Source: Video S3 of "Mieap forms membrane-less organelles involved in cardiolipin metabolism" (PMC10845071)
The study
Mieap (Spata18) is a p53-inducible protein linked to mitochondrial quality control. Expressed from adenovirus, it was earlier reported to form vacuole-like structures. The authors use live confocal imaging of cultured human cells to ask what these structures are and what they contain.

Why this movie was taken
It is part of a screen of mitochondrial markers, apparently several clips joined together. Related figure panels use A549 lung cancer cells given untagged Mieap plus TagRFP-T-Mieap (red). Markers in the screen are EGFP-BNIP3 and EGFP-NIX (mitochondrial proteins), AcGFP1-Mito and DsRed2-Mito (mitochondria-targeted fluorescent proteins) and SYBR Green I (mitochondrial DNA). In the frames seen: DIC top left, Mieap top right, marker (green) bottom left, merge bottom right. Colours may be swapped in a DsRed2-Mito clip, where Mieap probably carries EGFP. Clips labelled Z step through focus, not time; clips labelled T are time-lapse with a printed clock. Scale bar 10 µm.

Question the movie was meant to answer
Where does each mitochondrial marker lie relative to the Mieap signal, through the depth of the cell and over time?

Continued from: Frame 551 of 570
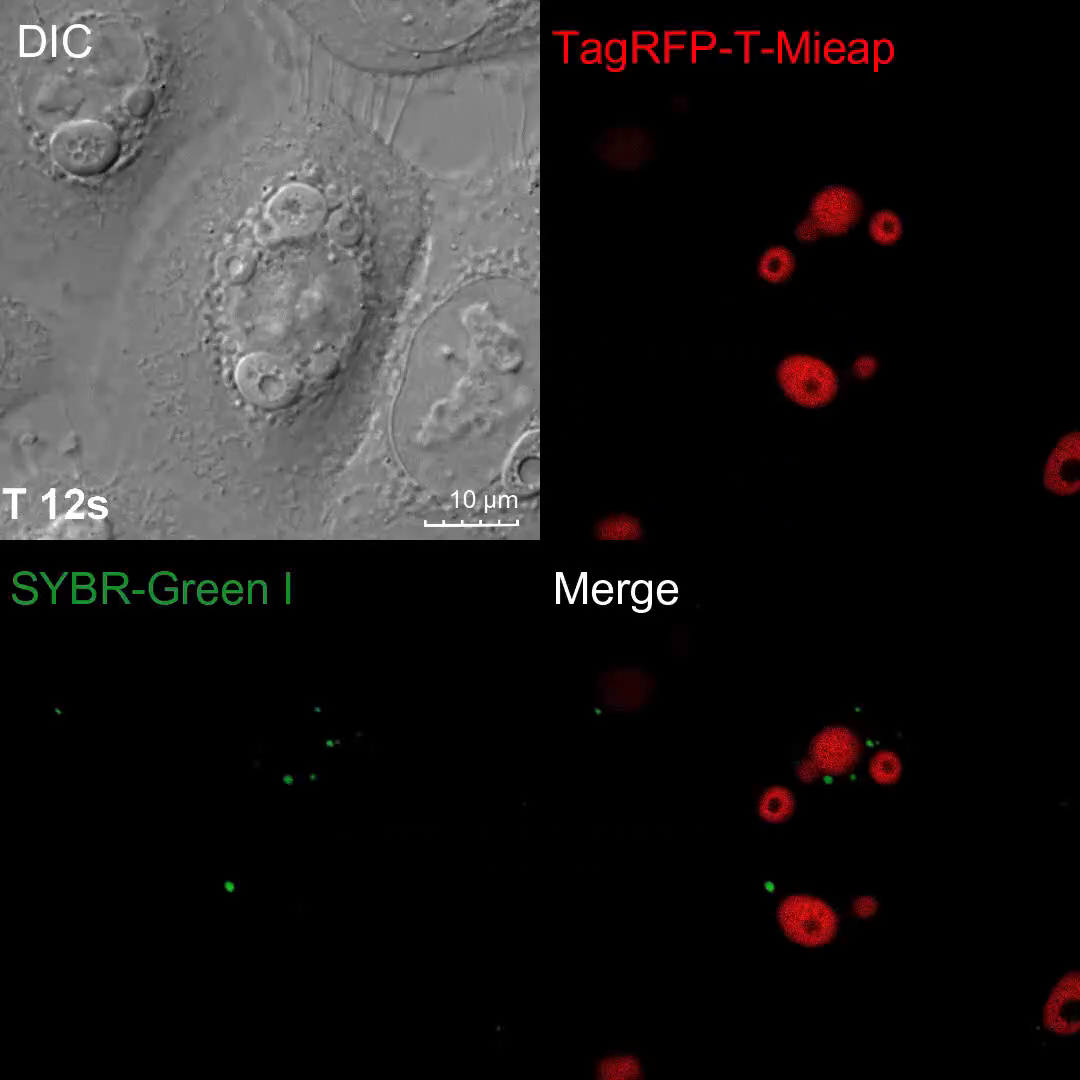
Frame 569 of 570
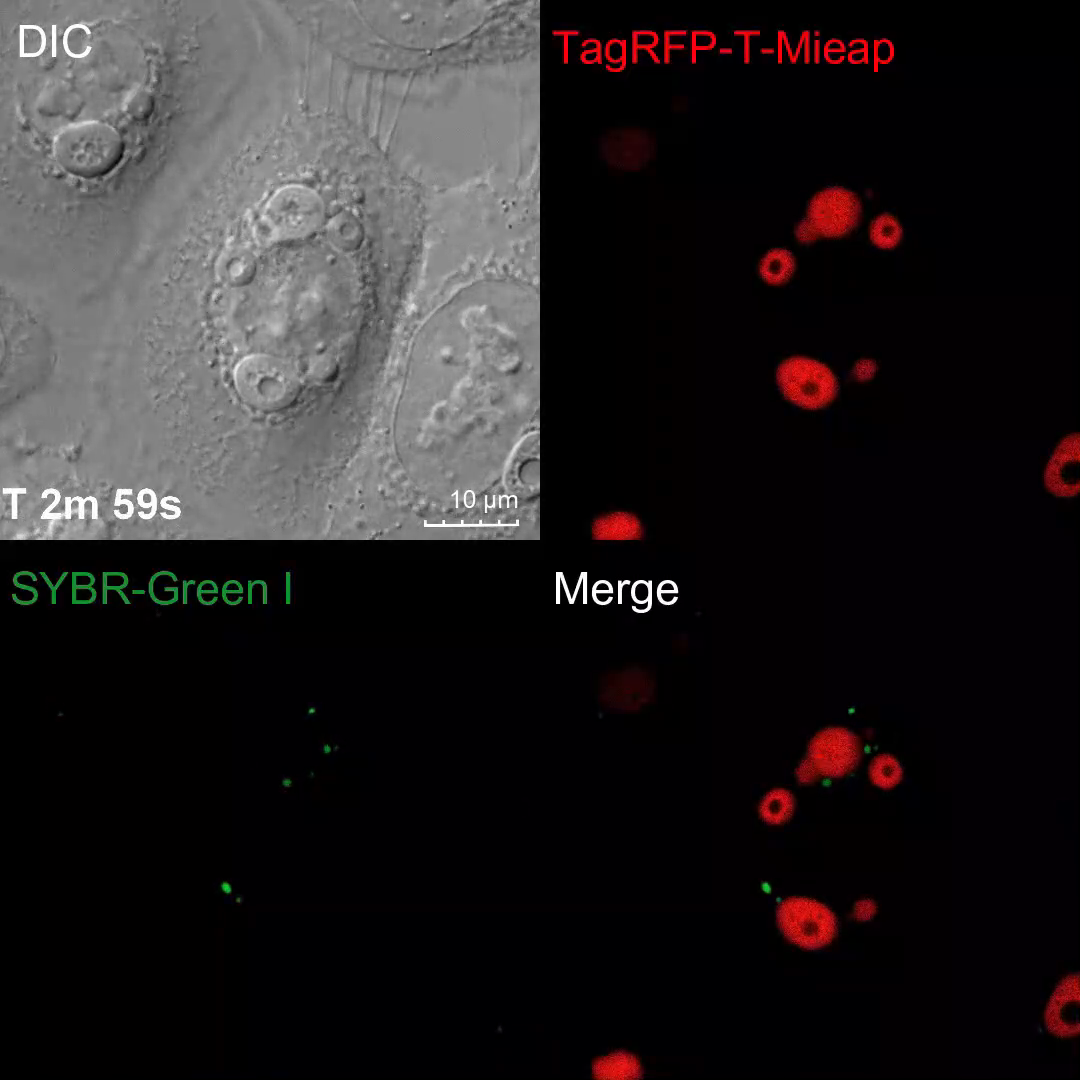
The cell keeps its detectable mitochondrial DNA outside the Mieap bodies from 12 s to 2 min 59 s, so the separation lasts in this plane. Most SYBR Green I puncta shift by only about 0.5 µm, partly with the bodies. The one abutting the upper body's nuclear side stays there, which fits mitochondria confined in crowded perinuclear cytoplasm, though tethering is possible. A faint punctum appears at the lower body's edge without entering it. Others brighten or fade, probably by moving through focus, so this isn't DNA synthesis or loss.

Mieap bodies keep their shapes and clear central pockets. The fainter lobe joined to the upper body neither merges nor rounds up with it. Three minutes is too short to exclude a liquid: in a companion movie, two Mieap bodies took tens of minutes to coalesce.

With the BNIP3, NIX, AcGFP1-Mito and DsRed2-Mito results, this argues against vacuoles that engulf whole mitochondria. It doesn't show that the bodies are unrelated to mitochondria. A compartment growing inside a mitochondrion could exclude the same markers, although neither BNIP3 nor NIX showed a coat around one. In companion movies the cardiolipin dye NAO and several cardiolipin enzymes do enter Mieap bodies, so what they exclude is selective.

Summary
These human cells gather Mieap into rounded, protein-filled bodies beside the nucleus, mostly about 2–10 µm across, and keep every mitochondrial marker in this screen outside. Mieap fills each body rather than coating its surface, except for round Mieap-poor pockets. Many pockets open and close within the focus series, so they are probably enclosed droplets. This favours a condensate-like compartment over a hollow vacuole, although a bounding membrane was not tested.

BNIP3 and NIX outline mitochondria crowded between the bodies and around the nucleus, and AcGFP1-Mito or DsRed2-Mito fills their interiors there. Over 9 min 26 s, BNIP3-bearing mitochondria thinned along one half of the largest body's nuclear side and accumulated along the other, while its pocket pattern persisted. NIX-bearing mitochondria lost part of a close-fitting strand between 32 s and 1 min 30 s. SYBR Green I puncta, probably mitochondrial DNA, stayed outside from 12 s to 2 min 59 s. Loose crowding therefore explains most contacts better than stable tethering, though some clusters persisted.

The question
All five markers lie outside the Mieap phase and its pockets, and some labelled mitochondria or puncta touch the surface. The depth evidence is clear for NIX (frames 129–183), AcGFP1-Mito (245–299) and DsRed2-Mito (350–404), and nearly complete for BNIP3 (13–67), where the far pole was unsampled. The close-ups of BNIP3 and NIX enlarge the same focus series, so they are not independent repeats. Over time, separation held for BNIP3 (85–117), NIX (201–233), AcGFP1-Mito (317–338), DsRed2-Mito (423–466) and SYBR Green I (550–570), but in single planes over minutes. SYBR Green I (478–570) is weakest, because few puncta are visible.

Absence of these markers does not mean absence of mitochondrial material. In companion movies of the same study, the cardiolipin dye NAO and several cardiolipin enzymes enter Mieap bodies, and smaller bodies lie within TOMM20-labelled mitochondria. Earlier work also placed some Mieap inside mitochondria (PMC3266916). The bodies may therefore be selective compartments formed in or from mitochondria, even though BNIP3 and NIX show no coat around them here.

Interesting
1. Small Mieap bodies often hold one central pocket, whereas the largest hold several (frames 85, 201, 569). Pockets could be a second immiscible phase that coarsens slowly, or trapped material. The pockets are certain, the size trend only moderately so. Measure pocket number against body volume, and test contents with inert tracers, lipid dyes and electron microscopy.

2. Closely spaced pockets did not merge in 9 min 26 s, and touching bodies did not round up in 3 min (AcGFP1-Mito and SYBR Green I cells) to 6 min 33 s (DsRed2-Mito cell; frames 85–117, 317–338, 423–466, 550–570). In a companion movie a touching pair of Mieap bodies does coalesce, over tens of minutes, so the phase is probably a slow, viscous liquid rather than a solid, and these clips are too short to see fusion finish. Test with photobleaching inside the bodies and pockets, and with hours-long imaging.

3. Bodies gather beside the nucleus, and one flattens against it (frames 149–183). They could be soft and compressed, or positioned by the cytoskeleton, perhaps along with the persistent mitochondrial clusters. The flattening is clear in that cell, its cause speculative. Depolymerise microtubules or actin, and track body shape, position and mitochondria in three dimensions.

